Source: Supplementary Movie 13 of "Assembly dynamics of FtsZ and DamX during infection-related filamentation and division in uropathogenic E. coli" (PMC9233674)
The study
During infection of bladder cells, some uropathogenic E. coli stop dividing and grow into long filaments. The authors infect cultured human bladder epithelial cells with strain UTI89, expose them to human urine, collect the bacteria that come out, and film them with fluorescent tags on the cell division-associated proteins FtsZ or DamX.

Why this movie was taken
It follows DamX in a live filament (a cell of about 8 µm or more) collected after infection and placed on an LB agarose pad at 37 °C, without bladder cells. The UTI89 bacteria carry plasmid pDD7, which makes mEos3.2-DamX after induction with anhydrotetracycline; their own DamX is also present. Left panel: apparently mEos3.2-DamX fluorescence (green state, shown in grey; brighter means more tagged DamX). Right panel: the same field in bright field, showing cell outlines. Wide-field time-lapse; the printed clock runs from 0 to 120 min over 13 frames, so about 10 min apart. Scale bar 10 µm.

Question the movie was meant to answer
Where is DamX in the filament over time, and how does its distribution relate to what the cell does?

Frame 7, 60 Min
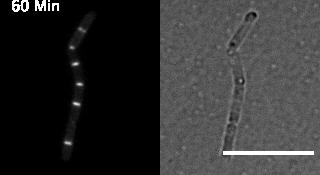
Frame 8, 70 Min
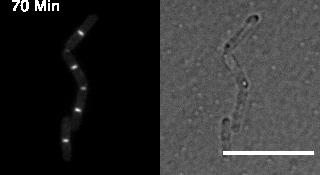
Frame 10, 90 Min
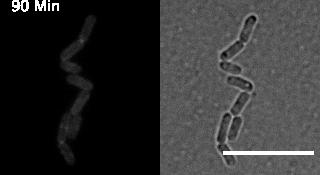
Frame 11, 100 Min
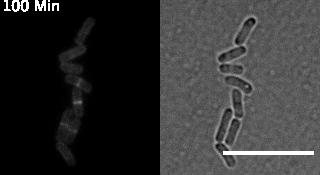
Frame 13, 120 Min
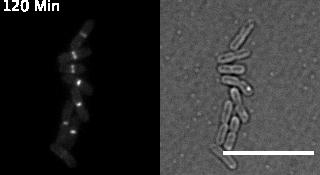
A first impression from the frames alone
The sister with the older inherited pole seems to start its next DamX ring later. Seen: at 100-120 min the order within pairs is not random. The curved cell leads its short neighbour. The inner rod of the freed polar pair leads the terminal rod, which has no clear band at 120 min. The rod next to the old filament centre has a much brighter band at 110 min than its sister. In the other end pair both start by about 110 min, and the inner rod is only slightly brighter by 120 min. Inference: if pole ages are assigned from the order of sites (original filament pole oldest, then quarter sites, then centre), the lagging or weaker sister carries the older pole in all four pairs. This could reflect old-pole inheritance of aggregates or damage, unequal nucleoid timing, or unequal DamX/FtsZ shares. Pole age is confounded with distance from the filament centre and partly with cell length. Four pairs can give this agreement by chance, and one pair is nearly a tie.

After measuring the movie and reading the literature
Sister bacteria restart division rings out of step
After one filament split into eight rods, one sister in three of four pairs built its next DamX ring clearly ahead of the other, but these movies cannot tell whether pole age, cell length, position or chance sets the order.

The tests that would decide this, end pairs matched for birth length and a DNA label, cannot be run on these movies. In the rods of Movie 12 the proposed pole-age rule came out 1 of 4 for, 2 against and 1 mixed. The cause of the pattern is therefore untested.

What is seen is a staggered start. One filament divides into eight rods, whose septa can be followed back to four sister pairs. In 3 of 4 pairs one sister is clearly ahead in DamX band signal at 110 min: 148 against 19, 167 against 49, 53 against 4. The top pair is a tie, 27 against 22, differing only in brightness at 120 min. Bleaching is not visible.

Pole age does match the direction in this filament, and in the one scorable end pair of Movie 14. But in Movie 13 pole order and distance from the centre are the same variable, only two pairs carry an original filament pole, and one of those is the tie. In Movie 14 another pair with equal pole age has a large lag, 107 against 8, so a lag does not need a pole-age difference.

Cell length does no better overall. In filaments the longer sister leads in 5 of 6 scored pairs, with the exception a near tie; some of those length differences approach tracing error. In Movie 12 rods it leads in only 1 of 4. Over all movies length scores 6 for, 3 against, 1 mixed; pole age 6 for, 2 against, 1 mixed. Position in the filament ranks the eight rods best, and body DamX signal before ring formation is higher in the leader in 4 of 4 pairs, though wide-field blur favours inner cells and the equal-age pair in Movie 14 does not support it.

The paper shows that early daughters from filaments are unequal in length and nucleoid size. Its Fig. 6 treats ring position and timing along filaments, not sisters by pole age. Slower growth of old-pole sisters is known, at about 2%, which by my arithmetic is under a minute per cycle.

My preferred reading is ordinary sister inequality without a special role for pole age, at about 50%, with pole age and position or DamX share at about 20% each. The claim covers two filaments and a few rods, and nothing wider.

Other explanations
(1) Older-pole lag, about 20%. FOR: in filaments 5 of 5 scorable pairs go this way (4 in Movie 13, one of them a tie at onset; 1 in Movie 14); over all movies 6 for, 2 against, 1 mixed, plus 1 undecided. AGAINST: 4 clear filament pairs in one direction is 1 in 16 by chance, one-sided; Movie 12 gives 1 for (B), 2 against (U, A), 1 mixed (L); L3/L4 lags without an age difference. Only R1/R2 and R7/R8 in Movie 13 carry an original filament pole against a quarter-site pole, and R1/R2 is the tie; in the inner pairs the older pole is only about 10-20 min older (inferred from ring loss). Published growth difference is 2.2%, under 1 min at a 28-min doubling by my arithmetic, against lags of about 10 min or more here. (2) Axial position or DamX share, about 20%. FOR: strongest rank correlation over eight rods; pre-ring body signal is higher in the leader in 4 of 4 Movie 13 pairs (34.8 v 26.1, 36.4 v 32.1, 39.9 v 30.6, 25.2 v 22.8). AGAINST: wide-field blur from neighbours raises inner rods; L3 and L4 lie either side of the centre at equal rank and have similar body signal (about 64 v 71 at 80 min, derived), yet lag. Position and pole order are the same variable in Movie 13. (3) Imaging artefact or wrong sisters, about 10%: frame 13 bright field has a different focus and R6/R7 overlap, but bands are sharp in frames where sisters lack them, and septa are traceable.

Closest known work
Nearest opened: PMC546039 (passages), old-pole E. coli sisters grow 2.2% slower over 7,953 pairs, the new-pole sister is 0.9% larger, and an earlier experiment is cited as hinting that old-pole cells divide later. Same direction; differs in exponential rods, growth rather than DamX rings, and a far smaller effect. Left as new: only the sister stagger of DamX rings after filament reversal, in few pairs. PMC6792439 (passages): longer doubling time in old-pole daughters; no filaments or ring marker. PMC4981707 (one passage): DamX and filamentation; nothing on sisters or poles there. PMC9233674 is the source. Search openings only: PMC11578582, PMC6137065 (old/new daughter asymmetry), PMC4960620 (adder model; a larger cell reaching threshold sooner is my inference).

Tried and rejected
Bleaching: median rod grey level steady. Length as a complete explanation: fails in Movie 12 (1 of 4) and as a ranking at 120 min. Pole age as a general rule: fails in Movie 12 (1 of 4). Inherited DamX share: 4 of 4 in Movie 13 but open to blur, and not supported by L3/L4. Filament body gradient before division: ends somewhat dimmer in most frames, confounded by the tapering cap. Movie 6: sisters slide past each other too soon to follow at the sampling viewed. Movies 7 and 11 viewed, not followed.

